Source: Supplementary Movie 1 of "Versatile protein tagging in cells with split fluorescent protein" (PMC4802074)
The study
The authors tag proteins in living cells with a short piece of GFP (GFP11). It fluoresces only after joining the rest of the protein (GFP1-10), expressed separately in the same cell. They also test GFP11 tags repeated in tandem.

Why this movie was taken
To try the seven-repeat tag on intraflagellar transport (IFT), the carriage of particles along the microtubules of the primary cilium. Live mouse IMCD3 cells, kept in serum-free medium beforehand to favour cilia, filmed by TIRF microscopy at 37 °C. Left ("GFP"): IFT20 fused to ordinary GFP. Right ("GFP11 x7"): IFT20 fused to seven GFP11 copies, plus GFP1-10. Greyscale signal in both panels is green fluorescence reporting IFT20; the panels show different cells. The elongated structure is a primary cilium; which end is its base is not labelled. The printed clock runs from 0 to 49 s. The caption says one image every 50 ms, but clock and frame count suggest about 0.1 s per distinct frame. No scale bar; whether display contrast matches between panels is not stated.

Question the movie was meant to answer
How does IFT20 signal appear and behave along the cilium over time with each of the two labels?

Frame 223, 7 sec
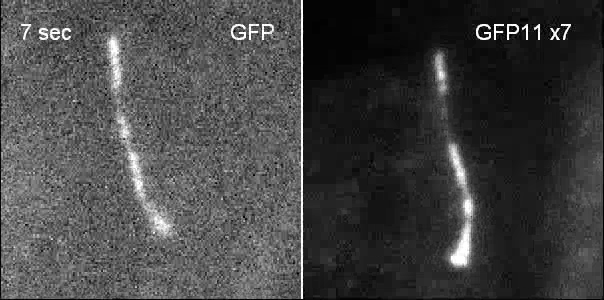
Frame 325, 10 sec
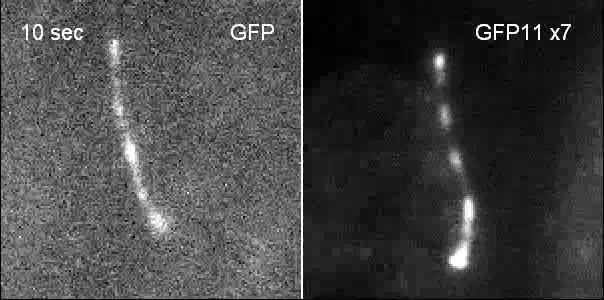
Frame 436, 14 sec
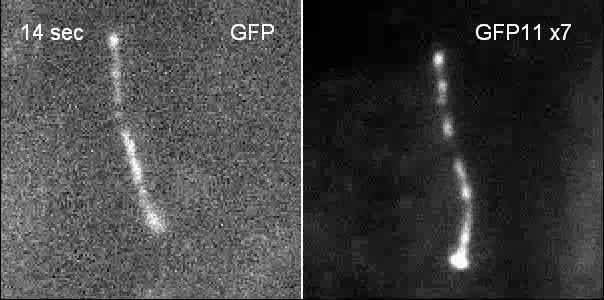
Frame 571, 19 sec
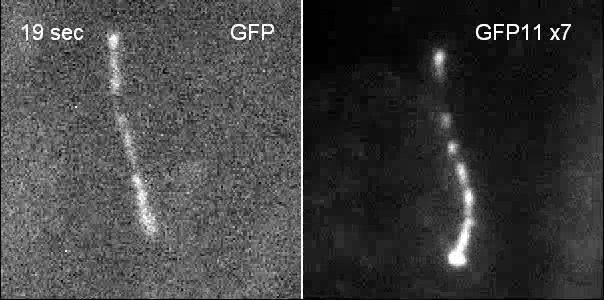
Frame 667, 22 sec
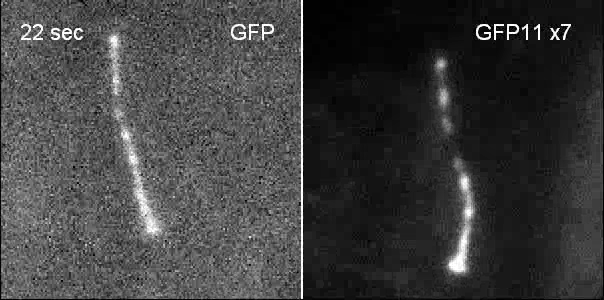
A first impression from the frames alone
Returning IFT20 slows in the base-proximal half while tipward trains cross it at full pace. Seen: baseward bodies tracked in the notes move at about 18-20% of cilium length per second above mid-cilium. Below it they drop to about 10% and then 4-5%, spread into streaks and merge with the pool (7-13 s and 22-27 s; a milder drop near 47-49 s). Tipward trains in the same stretch stay near 13-18%, apart from one slow departure, so foreshortening or a label artefact is an unlikely cause. Established: microtubule number and doublet organisation change along primary cilia, and kinesin-2 and dynein-2 are separate motors. Inference: dynein-2 drive may weaken, returning trains may queue before the base, or the axoneme there may differ. A direction-specific, position-dependent brake would be a real property of return transport. It rests on a few trains in one cilium, and trains merging could imitate slowing.

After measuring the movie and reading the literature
Returning cilium cargo trains slow past mid-cilium
In both cilia filmed here (2 of 2), IFT20 particles returning from the tip typically move about a fifth to two-fifths slower past the middle of the cilium, while outgoing particles over the same stretch do not slow; the cause is untested.

What cannot be decided first: nothing in this movie labels dynein-2, tubulin or ciliary zones, and the paper's only other movie has no cilia. The cause is therefore untested, and the claim covers two cilia.

IFT trains go up the primary cilium with kinesin-2 and return with dynein-2. The first reader saw return trains slow in the base half of one cilium while outgoing trains kept pace. This is present in 2 of 2 cilia. I straightened each cilium, corrected drift at the tip, and measured line slopes in kymographs by direction. Using all bands, return speed in the base half is 0.64 [0.54-0.75] of tip-side speed with GFP11x7 and 0.80 [0.64-0.89] with GFP; outgoing speed is 1.12 and 1.18. Simulated constant-speed trains over a bright base showed no such difference. Tilt would slow both directions.

The form differs from the first description. The slow zone is strongest just past the middle (0.60 and 0.67) and speed largely recovers near the base in the GFP cilium, and partly in the other after 28 s. The quoted 4-5% per second fits 2 of 4 GFP11x7 trains followed far enough; two others regain about 15%. Of 7 hand-seeded trains, 6 slowed. This speaks against dynein steadily weakening or a jam backing up from the base. Queueing is also less likely: return segments with no neighbour within 1.5 s slow as much, and in one merger the leader slowed first. Loosening of trains into diffusing material remains a serious rival, given the broad streaks.

Evidence against: two automatic tracers showed nothing but demonstrably jumped between trains; lag correlations were mixed in both directions; the simple rank test in the GFP cilium gave p=0.056; and outgoing trains slow near the tip, which adds to the directional contrast.

The source paper's Fig. 4a, evidently from these cilia, shows the curved return lines, but the text does not mention them, and straight-line fits gave one mean per direction. Supplementary Fig. 3 has stills only. The nearest paper opened reports worm IFT dynein at constant speed until it slows at the transition zone and base; other worm data show equal return speeds in middle and distal segments. What is left as new is a mid-cilium slow zone for one direction in mammalian cilia: a new case of a known kind, needing position-resolved speeds from many cilia with dynein-2 and zone markers.

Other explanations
1. Return trains loosen, so the signal spreads and diffuses. For: broadened streaks in the base half. Against: ridges stay continuous, several narrow at 10-15%/s. Untested directly. About 0.25. 
2. Queueing/merging imitating slowing. For: bunching at 7-8 and 20-27 s. Against: isolated segments also slow in both cilia; leader slowed first in the one clear merger. The isolation test uses detected neighbours only, so faint ones may be missed. About 0.1. 
3. Stalls at crossings with outgoing trains, as in VashL Chlamydomonas. For: dense outgoing traffic. Against: crossings also occur in the tip half at full speed. Not tested crossing by crossing. About 0.1. 
4. Foreshortening by tilt. Against: must slow both directions; outgoing trains are 12-18% faster there. Below 0.05. 
5. Detection bias over a brighter base. Against: synthetic control flat; holds at strict thresholds. The control had less noise and structure than the GFP panel. About 0.1 as a contributor. 
6. Glass contact or photodamage: cannot be excluded. Adhered Leishmania slow retrograde more than anterograde, but over time. About 0.15.

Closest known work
NEAREST: PMC5331336 (opened, passages read). C. elegans IFT dynein trains keep about 1.7 um/s along distal and proximal segments and slow in the transition zone/on approaching the base. Same: return trains slow on the base side. Left as new: mammalian cilia, slowing beginning near mid-cilium (inferred ~3-4 um from the base), and outgoing trains spared; in the worm a similar deceleration is reported for kinesin motors. 
PMC3112216 (opened): worm return speeds similar in middle and distal segments (DYLT-1 1.21 vs 1.23 um/s), so no mid-cilium drop there. 
PMC4171540 (opened) and PMC11112123 (opened): IMCD3 IFT, mean speeds only in passages read. 
PMC5928066 (opened): deglutamylation slows anterograde not retrograde IFT; inversin zone resists deglutamylation. Zoned track, but the opposite direction affected. 
PMC11770126 (opened): crossing-linked stoppages in VashL mutants. 
PMC11148470 (opened): retrograde slows more over time in adhered flagella; not positional. 
PMC5451262: queueing before departure. PMC3736543, PMC11349379: opened, no position profile in passages read. PMC11043347: word search, no match.

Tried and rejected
Measurements against or not supporting the reading: (a) two automatic whole-length tracers found no difference (median base/tip ratios 0.83-1.19; 0.92-1.06); overlays show them jumping between trains, so discarded. (b) Lag correlation gave mixed return values and also low tipward values in base-half rows (4.7 and 4.5%/s in GFP11x7; 5.6, 2.4, 3.1 in GFP), and low return values in tip-half rows (4.2, 2.5), i.e. wrong-lag locking or real slow events. (c) Radon return speed rises again at 71% (16.0 and 14.5). (d) GFP tip/base rank test p=0.056. (e) GFP return speed largely recovers at 78-88%, and GFP11x7 partly after 28 s. (f) 1 of 7 seeded trains did not slow; the 20.2 s train was fast (18.9) at 51-68% before slowing; the 16.2 and 28.5 s trains regain about 15. (g) At 12% from the tip GFP Radon return speed is already low (11.5). (h) Tipward trains are slower near the tip in both cilia, so part of the ratio-of-ratios comes from outgoing trains. Automatic base-edge tracking failed, so alignment is to the tip only. Bands in a check were chosen by me; a check uses all bands and gives smaller effects in GFP.

